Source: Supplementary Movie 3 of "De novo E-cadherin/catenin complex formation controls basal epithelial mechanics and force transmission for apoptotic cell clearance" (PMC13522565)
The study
The authors induce apoptosis in some cells of early zebrafish embryos by expressing the pro-apoptotic protein Bax, and film in living embryos how the outer surface epithelium (enveloping layer) deals with the dying cells. They ask what cell-cell adhesion proteins do in this process.

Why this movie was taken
It follows E-cadherin in epithelial cells that are in contact with apoptotic targets. Cyan is E-cadherin-YFP, tagged at the endogenous cdh1 locus (knock-in line). Red is the membrane marker Lyn-tdTomato, carried by the Bax+ apoptotic targets; the methods describe transplanting such cells from wild-type donors into knock-in hosts for this kind of imaging. No E-cadherin perturbation is described. Single panel, two-colour overlay, confocal. A clock in minutes is printed, reading 42.12 min in the last frame. The scale bar is probably 10 µm (as in the related figure; not stated for the movie).

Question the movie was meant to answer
Where is E-cadherin in the epithelial cells while they interact with apoptotic targets, and does its distribution change over time?

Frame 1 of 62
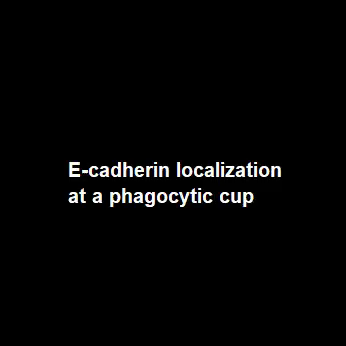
The enveloping layer is the thin, single-cell-thick epithelium that covers the early zebrafish embryo. Its cells hold together through junctions in which E-cadherin molecules on neighbouring membranes bind each other outside the cell and connect, through catenins, to actin inside. From other work, these surface cells also act as phagocytes before professional macrophages exist: they recognise dying cells, often through exposed phosphatidylserine, and extend actin-driven membrane around them as a cup that closes into a phagosome. Here, Bax drives the targets into apoptosis by permeabilising their mitochondria, and Lyn-tdTomato outlines their membranes. E-cadherin-YFP comes from the endogenous cdh1 locus, so it should report the protein near its normal level; if the targets are transplanted wild-type cells, the YFP at a contact belongs to host cells rather than to the corpse.

The experiment asks whether an epithelial cell keeps E-cadherin at its junctions with neighbours or also places it where it touches the target. Enrichment there could mean adhesion to the corpse, but folded or doubled host membrane could look similar.

This frame is only the title card, so it shows no cells; the state of the epithelium, the target and any cup is still unknown.

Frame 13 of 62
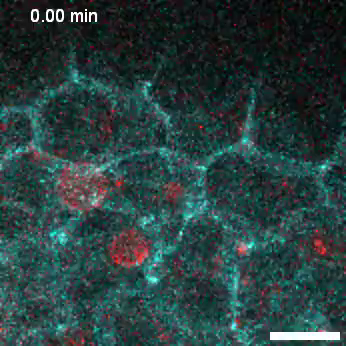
The epithelium is intact and already in contact with apoptotic targets as the recording starts. E-cadherin-YFP traces the cell borders as a polygonal network, strongest at several vertices where cells meet, as expected if the cells keep their adherens junctions while handling corpses.

Lyn-tdTomato marks two rounded bodies, both smaller than the surrounding cells, plus scattered smaller pieces, which fits apoptotic cells that have shrunk and broken up. The first target, abutting a cell border, carries mixed E-cadherin and Lyn signal. The second, about three quarters as wide, is mostly Lyn, with E-cadherin-rich patches close beside it and a brighter irregular band along one flank. That band could be host membrane beginning to cup the target, but a junction or folded membrane passing nearby would look the same. Likewise, the mixed signal could be host membrane above or below the corpse. No closed E-cadherin ring is evident, so whether either target is being engulfed remains open.

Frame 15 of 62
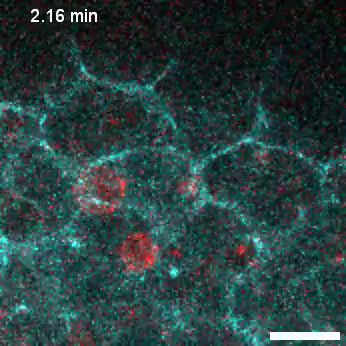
The epithelium keeps its adherens junctions while the apoptotic targets shift beneath or between its cells. E-cadherin still outlines the same polygonal network, but the first target has moved along its cell border farther than nearby vertices have. A small fragment has also come up against a neighbouring junction, where its signal now partly overlaps E-cadherin. Whether host cells are pulling or pushing these bodies, or the corpses are passively carried by tissue movement, cannot be told yet.

A short E-cadherin-rich line has sharpened along the first target's base and now crosses its outline. The line continues past the corpse as an arch bounding the next cell, so it is more likely the junction between two host cells, with the corpse overlapping it, than an early cup.

The band beside the second target thinned and then broke into diffuse signal and spots instead of extending around it. That argues against a cup there; a junction leaving the focal plane is more likely, since other nearby borders fade too. Neither target is visibly enclosed.

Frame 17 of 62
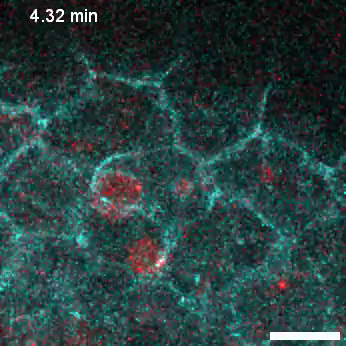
The epithelium now shows the first target sitting in the corner of one host cell. Over about two minutes the E-cadherin border above the corpse bent from a shallow arc into a hook around one flank, and the line across the corpse's lower part lengthened. Hook and line join at the corner and run on to neighbouring borders, so together they are best read as the outline of the host cell, not as a cup wall. Some Lyn signal lies beyond the lower line, so the corpse overlaps the border with the next cell. Inside the hook, a fainter E-cadherin arc has just appeared over the corpse itself. It could be the first host membrane being fitted to the target, although it is still weak.

The second target has E-cadherin along one flank, which concentrated into a patch overlapping bright Lyn. The patch is continuous with a border-like band, so a corpse pressed against a junction would explain it, while local adhesion or an early cup remains possible. The small fragment has separated from its junction, so that overlap was brief. The surrounding junctional network persists.

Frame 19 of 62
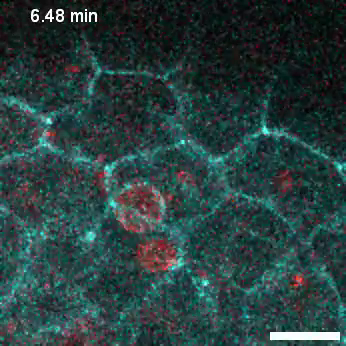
The epithelium now carries E-cadherin on the first target itself, in an arc distinct from the cell-cell junction. The arc first spread over the face toward the overlying border, and a minute later it also followed the flank that had been bare. Meanwhile the corpse moved away from the overlying junction, staying in contact with the host cell's border at one flank. This fits a host cell drawing its membrane around the corpse while keeping its junction. A line still crosses the lower part of the target and continues at both ends into cell borders, so it is probably the junction with the next cell. Lyn-marked material beyond that line has little E-cadherin of its own. The corpse therefore straddles two cells in this plane, and the cup covers mainly the part within one of them.

At the second target, the E-cadherin patch sharpened into a bright line overlapping Lyn, then became dimmer and more diffuse. The line extends past the corpse in both directions, as a cell border would, so the target is probably pressed against a junction. Any added cup membrane cannot be separated from it.

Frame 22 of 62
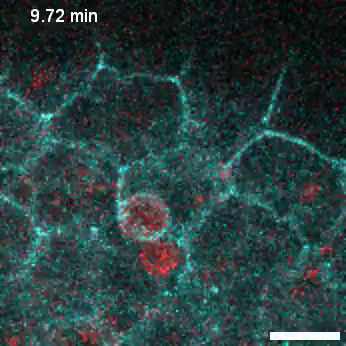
The epithelium now surrounds the first target with an almost continuous E-cadherin rim in this plane. The rim stayed patchy at first, then strengthened along the lower flank and evened out around a rounder body, with most Lyn signal inside it. The line that crossed the target is no longer seen inside it; instead, the host cell's borders meet the rim at one flank and at the side facing the second target. Part of the rim may therefore be the junction bowed around the corpse, while the arc inside the host cell, away from any border, is better evidence for cup membrane. The rim still carries some Lyn, as expected where host and corpse membranes lie too close to resolve. A ring in one plane does not show closure, since the cup may remain open above or below.

Host cells thus keep E-cadherin at junctions while also having it at the corpse. The second target, by contrast, has no rim: E-cadherin briefly curved along one flank, then receded to a border-like line. Merely touching the epithelium therefore seems insufficient for encirclement, unless that target's rim lies out of focus.

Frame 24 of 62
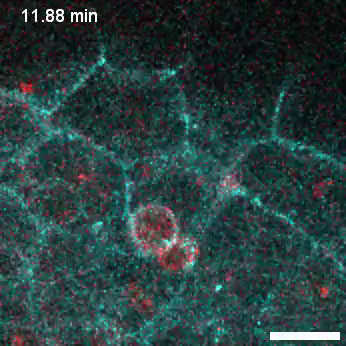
The epithelium now has the second target pressed into one of its cell borders. E-cadherin first brightened where the two corpses meet. Over the next minute the second target moved across a small gap to the border on its far side, faster than the surrounding tissue, and that straight line gave way to a patchy arc bending over the target toward the shared face. A corpse pushing into a junction, or beginning to pass beneath it, explains this most simply, since the arc appears just as the straight line disappears. Host membrane starting to cup the target there could add to it. The opposite side still shows Lyn without clear E-cadherin. The brightness between the corpses may partly be two host membrane layers lying close together.

The first target keeps its rim, though E-cadherin is patchier and Lyn more evident there, so closure remains unproven. The neighbouring junction still touches its flank. The second target's motion could be driven by host protrusions or by crowding from the first corpse; no marker here reports which.

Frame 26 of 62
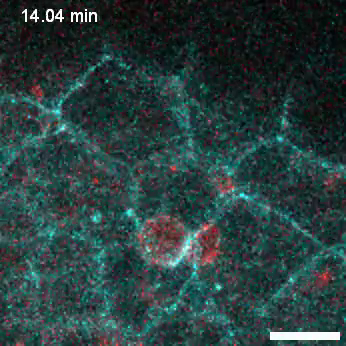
The epithelium lets the second target pass from one side of a cell border to the other. In the first minute the target straddled an E-cadherin line, with Lyn on both sides; by the next, most of its Lyn lay beyond the line, having moved about two thirds of its own width relative to the tissue in two minutes. A body enclosed inside one cell should not cross an intact border. The target is therefore probably still outside the cells at this stage, sliding beneath the sheet, perhaps pushed by host protrusions.

E-cadherin has meanwhile drawn into a bright, continuous curve that hugs the first target and runs along the second's upper edge. A border-like strand continues from it away from the corpses, and a fainter one leads toward the neighbouring junction. The curve therefore includes a cell-cell junction lying between the corpses, probably pressed against cup membrane on the first.

Around the rest of the first target, the rim is dimmer and patchier. E-cadherin may be moving toward the contact, or the plane may have shifted, as the nearby border also blurred to a spot. Neither corpse is demonstrably enclosed.

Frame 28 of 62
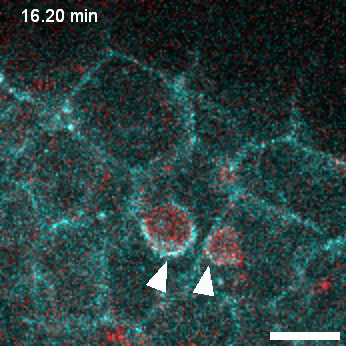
The epithelium now holds the border-associated target in an E-cadherin-rich cup that stands apart from the junction beside it. About a minute earlier, the junction met the first target at a bright spot while the second had drawn slightly away. By now a dim gap separates the corpses, and E-cadherin follows the first target's base and both flanks, mostly just outside its Lyn signal. The shared curve I described was therefore probably this cup and a junction pressed together. That the cup keeps its E-cadherin after parting from the junction argues that host membrane carries it on the corpse, although the plane may also have shifted. The side facing the nearby border is weaker and patchy, so the cup may still be open there.

The second target carries E-cadherin mainly on its near flank, along a faint line leading toward a vertex. The authors' arrowheads point to both targets, but this contact could be an early cup or the junction itself.

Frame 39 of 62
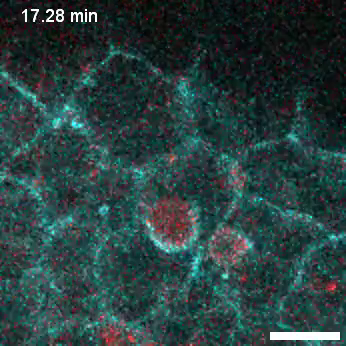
The epithelium keeps E-cadherin in a cup on the first target about a minute later. E-cadherin still lines the base and both flanks at the edge of the Lyn signal, strongest at the base, while the weak rim on the face toward the nearby border has faded, leaving Lyn there largely bare. In this plane the cup is therefore open on that side. Either host membrane has not sealed there, or its E-cadherin is sparse or out of focus.

At the second target, E-cadherin no longer favours the near flank: it now lies patchily on most of a rounder outline, mixed with Lyn, with a bright spot on the far side. The border-like strand from the vertex reaches the top of this corpse, and another segment has appeared below, between the two targets. These are probably parts of one junction passing beside the second corpse, so its earlier near-flank signal was at least partly junctional. A junction on one side cannot explain E-cadherin around the other sides, however, so this patchy rim is the first good sign of host membrane around the second target. Membrane lying above or below it remains an alternative.

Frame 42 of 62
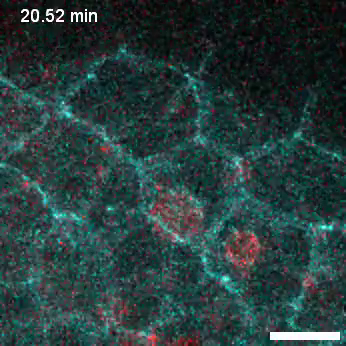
The epithelium loses the deep E-cadherin cup around the first target within about a minute, and the signal does not rebuild by the end of this interval. E-cadherin leaves the far flank first. What remains is a straighter line along the opposite lower edge that connects at both ends with other cell borders, so it is the host cell's border with the next cell, against which the corpse rests. Part of the earlier cup's base may have been this border. Fainter E-cadherin still mixes with Lyn across the target. The cup may be remodelling or shedding E-cadherin, or the plane may have moved from cup to junction level.

The second target loses its patchy rim over the same two to three minutes. It separates from its neighbouring border and lies within a single host cell's outline, mostly Lyn with little E-cadherin. That rules against a junction running across it in this plane. It could be a newly internalised corpse whose membrane has lost E-cadherin, or one lying beneath that cell. The host junctions persist, so handling corpses has not visibly dismantled the epithelium.

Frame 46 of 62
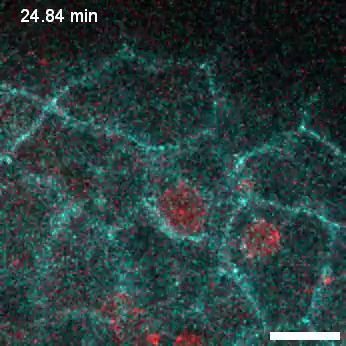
The epithelium again carries more E-cadherin along the first target's base, although the total around the target barely rises. E-cadherin first gathers along the lower flank, then faintly follows much of the outline, and finally strengthens into a thick crescent along one flank and the base, just outside the Lyn signal. The crescent lies where the host cell's border with the next cell ran a few minutes earlier, and no other border is visible between those two cells. Part or all of it may therefore be that border, bowed by the corpse. Cup membrane could add to it, and the brief fainter outline hints that some host membrane still surrounds the target, but this interval alone does not show a rebuilt cup. The opposite face remains poorly marked.

The second target stays inside one host cell's outline and shifts along with that cell's near border. It remains round and largely Lyn-marked, without a lasting E-cadherin rim. This fits an internalised corpse, or one lodged beneath the cell, and suggests that the two targets differ in stage or depth.

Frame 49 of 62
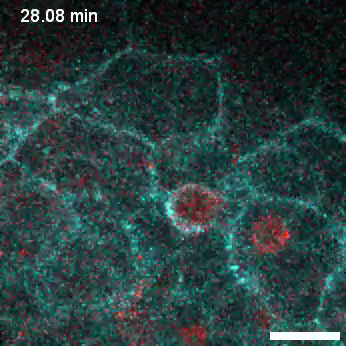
The epithelium extends E-cadherin around more of the first target over about three minutes. The crescent first strengthens at the base and flank, its tail reaching toward the border beside the second corpse. Within the next minute it curves over the face that had been poorly marked, making a C that opens toward the second corpse. A border straightening or drifting into focus would not curl over the corpse, so this spread fits host membrane advancing from the contact, probably pushed by actin. E-cadherin then becomes uneven, strongest on the flank and base and fainter, mixed with Lyn, over the newer part. The remaining side tapers without a clear rim, so closure is not shown.

On that open side, a Lyn-marked fragment that had left the nearby vertex comes up to the target. The target's outline then looks pointed there and afterwards blunter, probably because the fragment touches it.

A cell border now descends to meet the cup near its brightest flank, so some of that brightness could be junctional E-cadherin. The second target stays round and rimless inside its host cell's outline, still consistent with a corpse that is internalised or lying beneath the cell.

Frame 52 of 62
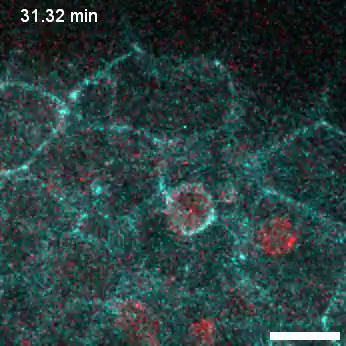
The epithelium now carries E-cadherin all the way around the first target in this plane. The side that had been open filled first, and about a minute later the rim was nearly continuous and even around a Lyn-rich core. This fits the cup's edges advancing until they meet, although closure above and below the corpse remains unseen. E-cadherin then became uneven again: the strongest arc now lies on the lower flank facing the second target, while the formerly bright opposite flank has dimmed and mixes with Lyn. E-cadherin may be redistributing within the host membrane, but borders elsewhere also changed sharpness, so the plane has probably shifted. A junction still meets the rim on its upper flank.

As the gap filled, the Lyn-bearing protrusion there separated as a small body with some E-cadherin signal. This is probably the fragment that had come up to the target a few minutes before, now left outside the rim, although a bleb pinched off by the closing cup would look similar.

The second target still lacks a rim, so the two targets remain at different stages or depths.

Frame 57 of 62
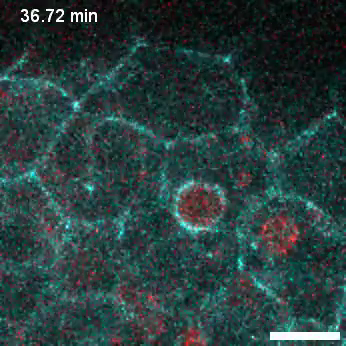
The epithelium now encircles the first target with a smooth, nearly continuous E-cadherin rim that has pulled away from the neighbouring junction. For about four minutes, the Lyn-rich core sat off-centre, with a broad zone of mixed E-cadherin and Lyn on its lower flank, probably folded or obliquely viewed host membrane. That zone then narrowed, its inner edge sharpened, and within the last minute the rim rounded up around the core. Over that last minute it also left the border that had touched its upper flank. Host membrane therefore seems to carry E-cadherin around the corpse itself, as expected for a late cup or newly formed phagosome. Sealing is still unproven, and a plane shift could contribute to the even outline.

The small Lyn-bearing body has drifted away from the target without gaining a lasting rim.

A border sharpened between the two targets, placing them in different cells' outlines. The second still lacks its own rim, so E-cadherin enrichment is not seen at every target, whether because of stage or depth.

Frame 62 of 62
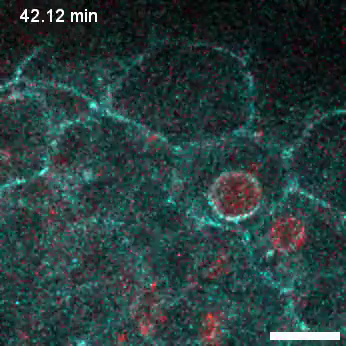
The epithelium keeps an E-cadherin rim on the first target to the end of the recording. The rim stays with the corpse as it shifts toward the second target within one cell's outline, about half its own width farther than the surrounding tissue moves. Over about five minutes the strongest E-cadherin passes from one flank to the base. The host cell's border runs along the base there for a minute or two, then partly separates as the rim ends round and thin, with more Lyn mixed in. Some basal brightness was therefore probably junctional, but a rim that stays with the corpse and can be told apart from the border fits a late cup or phagosome. Sealing remains unproven, and its changing evenness could be membrane remodelling or focus.

The second target still has no rim, only an E-cadherin spot near its lower edge, and its size and Lyn signal change little.

Overall, the epithelium places E-cadherin around one target, dynamically, while retaining its junctions. Whether that E-cadherin helps engulfment is not tested here.

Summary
The enveloping layer is an epithelium joined by E-cadherin junctions that can also engulf dying cells. Recording begins (frame 13, 0 min) with junctions intact and two Lyn-marked corpses in contact with it. The first corpse overlaps a border between two host cells. From about 5 min E-cadherin appears on the corpse itself, inside one host cell's outline, and by 9 to 12 min it rings most of the corpse, partly together with that border. At 16.20 min it forms a cup around the base and both flanks, with the face toward the nearby border less marked. The cup signal falls at 18 to 21 min, leaving mainly the host cell's border along the corpse. A basal crescent strengthens by 25 min, then curls over the corpse at 27 min and surrounds it by about 30 min. From about 37 min the rim is round and stays with the corpse to 42.12 min, although a border again lies along its base near 41 min. This fits host membrane wrapping the corpse into a late cup or phagosome, but sealing cannot be seen in one plane. The second corpse passes from one side of a cell border to the other (about 11 to 14 min), has a patchy E-cadherin rim at 17 to 18 min, loses it by about 21 min, and stays largely rimless inside another cell's outline. The junctional network persists throughout.

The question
Partly answered. The epithelial cells have E-cadherin in two places: at junctions with neighbours and around apoptotic targets. If the targets came from untagged donors, the YFP there belongs to host cells. Frames 28, 57 and 62 show this best, because the cup or rim is largely separable from nearby borders; in frames 19 to 26, and again in 40 to 47, borders along the corpse account for part of the signal. The distribution does change: ring (22), open cup (28), reduced signal (42), C-shaped cup (48), near-complete rim (51 to 62). Focal drift may account for some changes, especially the loss and return. At the second target the rim is brief, so lasting E-cadherin is not seen at every corpse. The movie does not test whether E-cadherin is needed for engulfment.

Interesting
First, E-cadherin around the first corpse is uneven, often strongest at the base or one flank. It might mark sites of firm adhesion, perhaps to E-cadherin on the corpse, or folded membrane, or the host cell's own border pressed against it. Moderate confidence in the asymmetry, low in its cause. Fast z-stacks with a host membrane marker, and cdh1-deficient corpses, would separate these.

Second, the smaller second corpse has a brief patchy rim and then none. It may be a new phagosome that has lost E-cadherin, or lie beneath the cell. A companion recording from the same study, titled "Transient E-cadherin enrichment on newly formed phagosomes", shows the same sequence: a target inside one cell's outline has patchy E-cadherin at about 14 min and almost none from about 18 min. That favours the first reading; low to moderate confidence. Following single targets with E-cadherin, phosphoinositide and Rab5 or Rab7 reporters would test whether E-cadherin leaves after sealing.

Third, both corpses move relative to the tissue. The second crosses a cell border, which suggests it was still outside the cells then, beneath the sheet; the first later shifts with its rim. Host protrusions or intracellular transport might move them, or flow at a different depth. Good confidence in the movement, low in active transport. Tracking in three dimensions with an actin reporter, then acutely inhibiting actin or myosin, would help.

